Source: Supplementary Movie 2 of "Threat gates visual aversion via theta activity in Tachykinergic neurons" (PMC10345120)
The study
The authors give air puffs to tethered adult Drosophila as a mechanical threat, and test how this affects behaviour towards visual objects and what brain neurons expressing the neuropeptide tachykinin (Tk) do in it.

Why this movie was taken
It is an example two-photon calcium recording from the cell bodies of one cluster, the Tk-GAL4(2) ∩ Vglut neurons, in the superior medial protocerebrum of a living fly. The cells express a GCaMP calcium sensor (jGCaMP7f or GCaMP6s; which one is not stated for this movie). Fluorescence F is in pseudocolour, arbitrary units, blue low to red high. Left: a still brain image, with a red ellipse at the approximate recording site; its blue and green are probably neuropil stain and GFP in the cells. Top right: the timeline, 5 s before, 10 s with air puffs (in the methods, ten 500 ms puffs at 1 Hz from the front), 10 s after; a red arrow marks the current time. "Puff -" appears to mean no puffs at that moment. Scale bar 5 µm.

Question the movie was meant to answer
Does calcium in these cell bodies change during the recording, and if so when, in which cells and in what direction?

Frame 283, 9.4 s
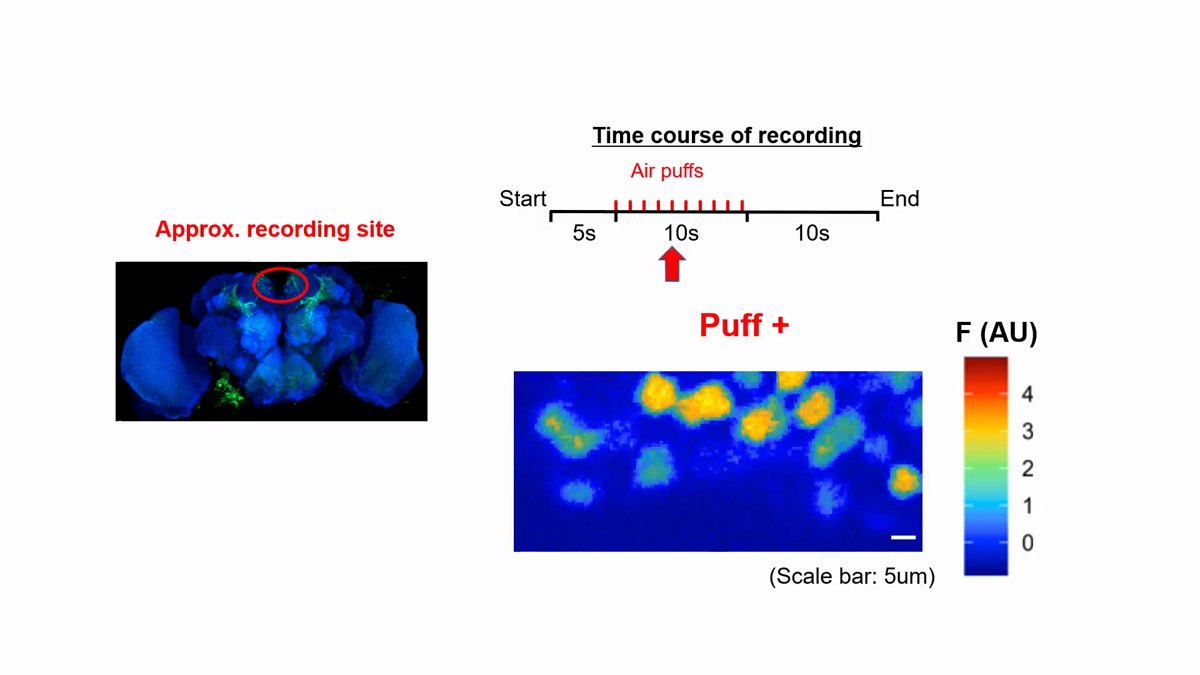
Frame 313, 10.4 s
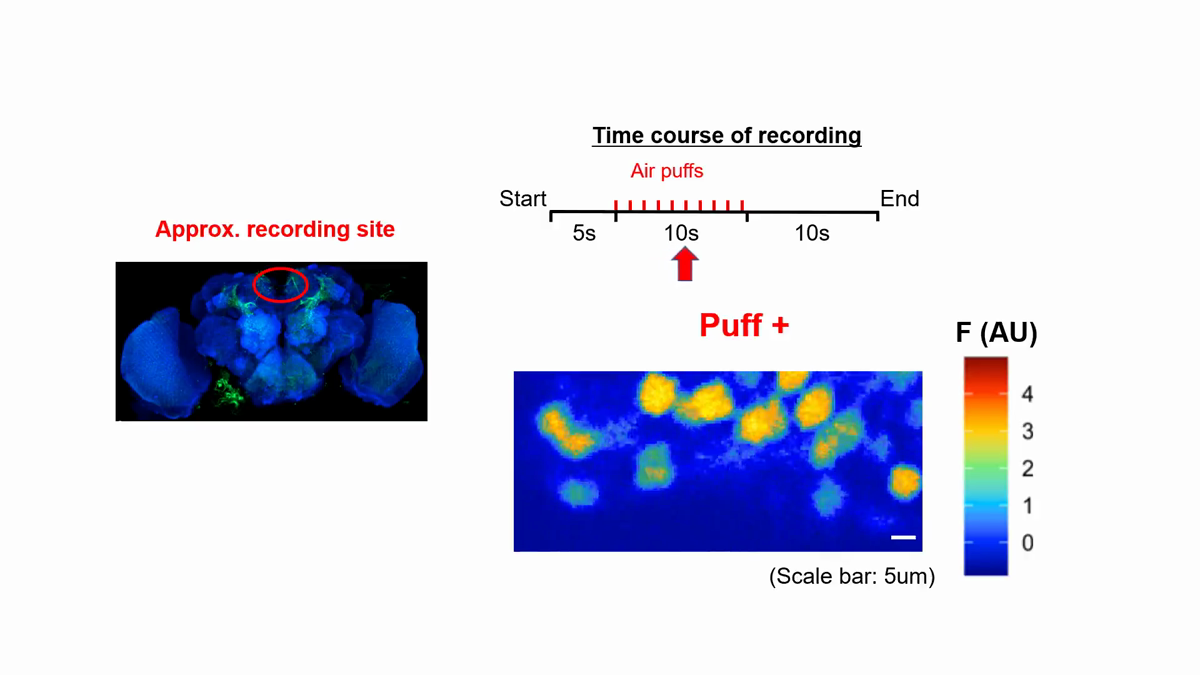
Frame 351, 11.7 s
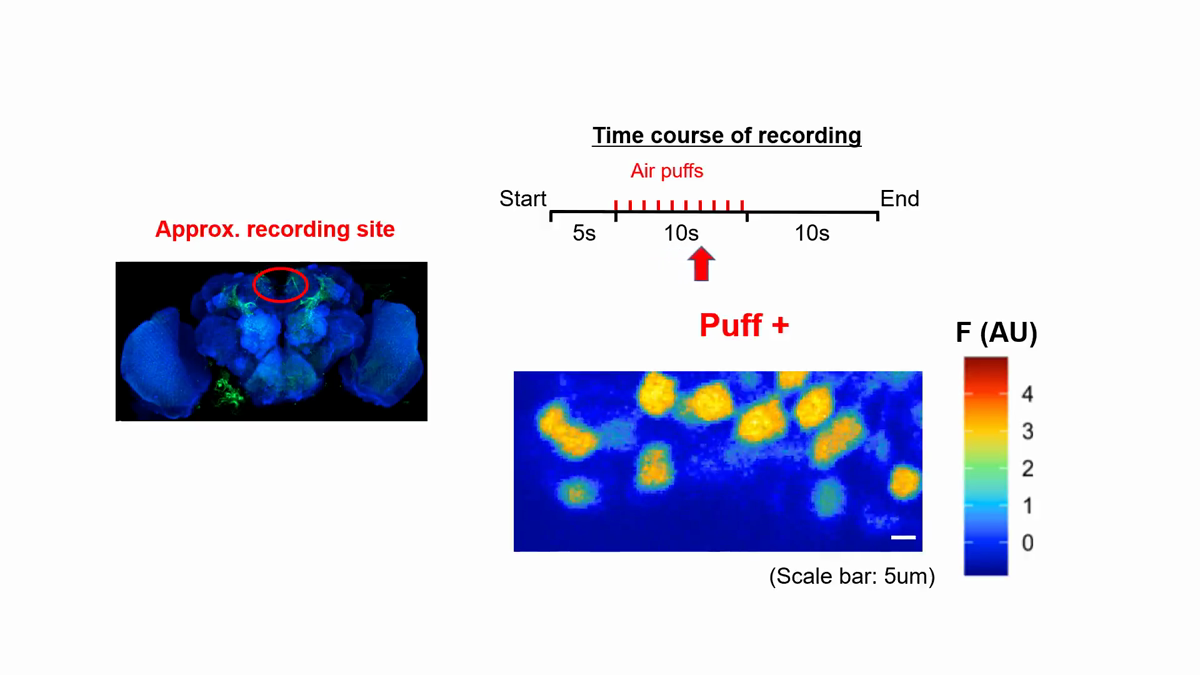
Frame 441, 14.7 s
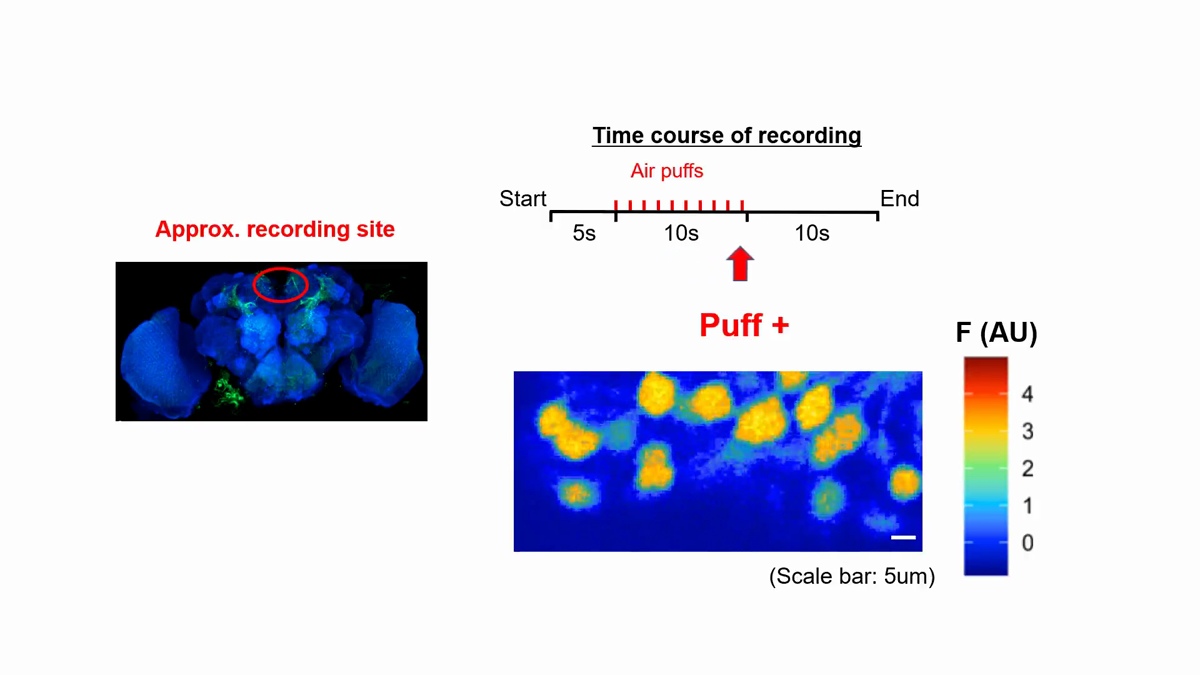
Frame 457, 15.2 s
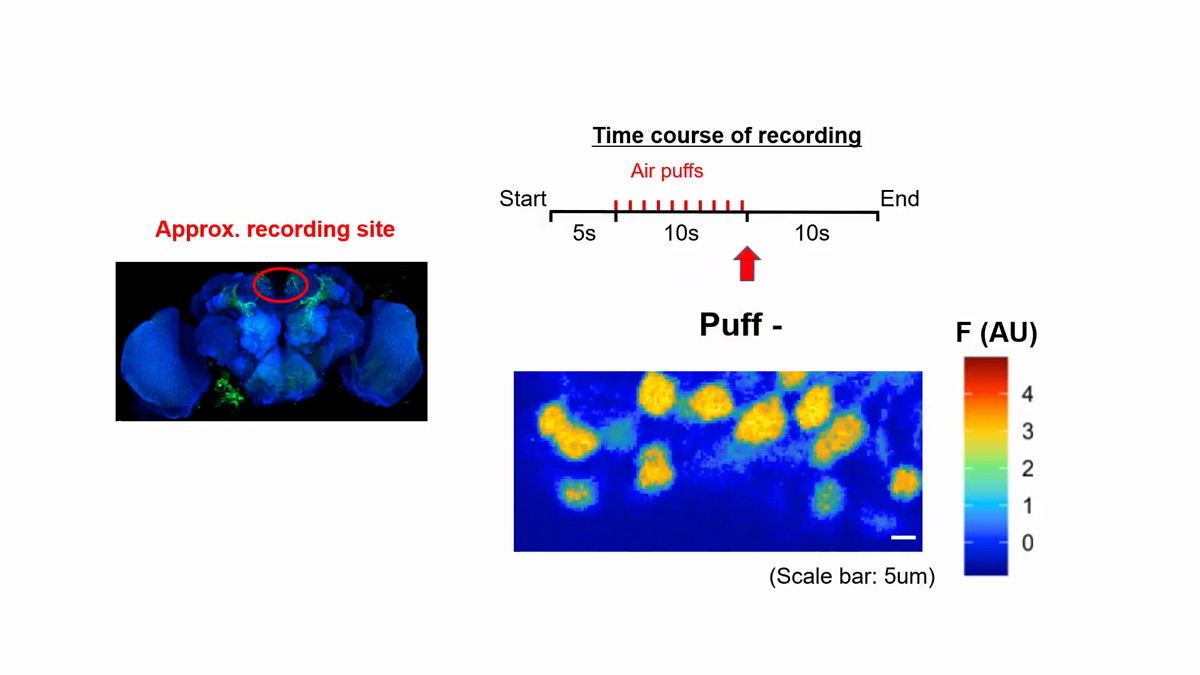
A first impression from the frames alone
One bright cell or half-cell dims while the cluster is excited and brightens again during recovery. Frames: the second bright soma begins as a broad two-lobed bright object. From about 9 s its left lobe dims to an intermediate remnant, opening a gap beside the leftmost bright soma, while its right lobe stays bright. The left lobe regains brightness from about 20 s and is nearly restored by 25 s. The surrounding somata do not visibly shift sideways. Inference: this may be a separate neuron inhibited by its neighbours or by a parallel pathway. In flies glutamate can inhibit through GluCl channels, so a Vglut cluster could contain mutual inhibition. A change in depth or local tissue deformation would look similar. A cluster average would hide such a cell.

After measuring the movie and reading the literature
One fly brain cell dims as neighbours brighten
One of two touching fly brain cells fades while most of its neighbours light up during a run of air puffs and later recovers, but this single recording cannot tell a real fall in calcium from a small change in focal depth.

What cannot be settled comes first. This is one trial of one fly, with no structural marker, no depth series and no repeat, and a movement test added at the end mostly failed to support movement. The cause of the dimming is open.

What is seen is firm. Most cell bodies of a tachykinin/glutamate cluster brighten from about 8.5 s, stay bright beyond the end of the puffs at 15 s, and fade from about 19 s. The left half of a bright double soma does the reverse: 452 on an ordinal colour scale before the response, 381 at 11-12 s, about 280 at 19-20 s, and 409 at the end, against a baseline scatter of 11. Its right half stays bright. The background never falls, so this is not display rescaling. It is not a lone cell: 4 of 21 measured discs fall, the others being three dimmer somata along the top and right edge, and all four follow one time course (r 0.82-0.91).

Two explanations are nearly level. The first, about 48%, is a local, reversible change in imaged depth on top of a real calcium rise. At upper right, somata fade, threads appear, and the pattern's match to baseline drops from 0.96 early in the response to 0.48 at its peak, then returns to 0.92. Only 3 of 21 tiles drop below 0.8, so any such change is local. Four of six tracked centroids move down by 2.5-4 px, but both edges of a soma move together in only 2 of 8, within noise; uneven brightening could account for the rest.

The second, about 43%, is a true calcium decrease. The lobe dims largely within its old outline and shares no fast jitter with the other decliners. The authors' Supplementary Fig. 5e,f plots cells that go negative in both puff trains, next to cells that rise. Their text says only that about 36% 'failed to exhibit' an elevation. Those decreases too could be depth effects: the Methods mention no motion correction or second channel, and depth shifts produce false negative modulation in mouse cortex.

Inhibition through glutamate-gated chloride channels is untested, and nothing here favours it over other causes. The other three movies show behaviour only. Decreasing cells are already in the source's plots; what remains is that they are not discussed as decreases. The decisive check is whether, in the deposited data, the lobe brightens in a neighbouring plane as it dims in this one.

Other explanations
1. True calcium decrease in separate neurons, about 43%. For: mostly in-place dimming with the outline kept, a stable touching partner, weak evidence of translation, and puff-decreasing cells on both puff trains in the source's Supp. Fig. 5e,f. Against: four decliners on one edge, with soma-to-thread picture change beside two of them. Mechanism (GluCl mutual inhibition, GABA input, loss of tonic drive) is untested; nothing here favours GluCl.
2. Pure in-plane drift or edge sliding, about 5%. Against: best in-plane shift of the lobe patch is 1-2 px for a lobe about 20 px wide.
3. Display rescaling or splicing, about 3%. Against: background never falls; saturation would hide a decrease, not create one.
4. Bleaching, about 1%. Against: recovers to 409 of 452.

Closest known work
PMC10345120 (source, opened) is nearest: same cells and stimulus; Supp. Fig. 5e,f already plots puff-decreasing cells beside rising ones. What is left: naming them as decreases, and in this movie one bright decliner touching a bright non-decliner, with dimming that follows the cluster's response rather than the puffs.
PMC7318612 (opened): locomotion-linked depth shifts of up to 5-8 um create false positive and negative modulation in mouse two-photon imaging. Same artefact kind; different animal and synapses.
PMC10168698 (opened): most fly neuron classes rise in walking while some serotonergic regions are inhibited. Opposite signs in one brain; different cells.
PMC10184743 (opened): a different, cholinergic Tk set without glutamatergic overlap; discusses tachykinin as inhibitory or excitatory. No in-cluster inhibition in passages read.
PMC6845231 (search abstract only): GluClα inhibition in fly vision; mechanism precedent only.

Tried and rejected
Per-frame rescaling: rejected. Rigid drift: rejected; best local shifts at peak are 2, 5, 1, 1, -1, 0, 0 px. Uniform brightening as the source of centroid shift: too small. Both-edge translation test: supports 2 of 8 somata only, so my earlier wording that the tissue deforms across the lower field is withdrawn. Shared fast jitter: none, weak test. Which predictor the lobe follows, motion or activity: cannot discriminate. Quantitative dF/F: not possible. Adjacent planes, red marker, repeated trials, GluClα knockdown: cannot be run here; the deposited raw data could not be reached.

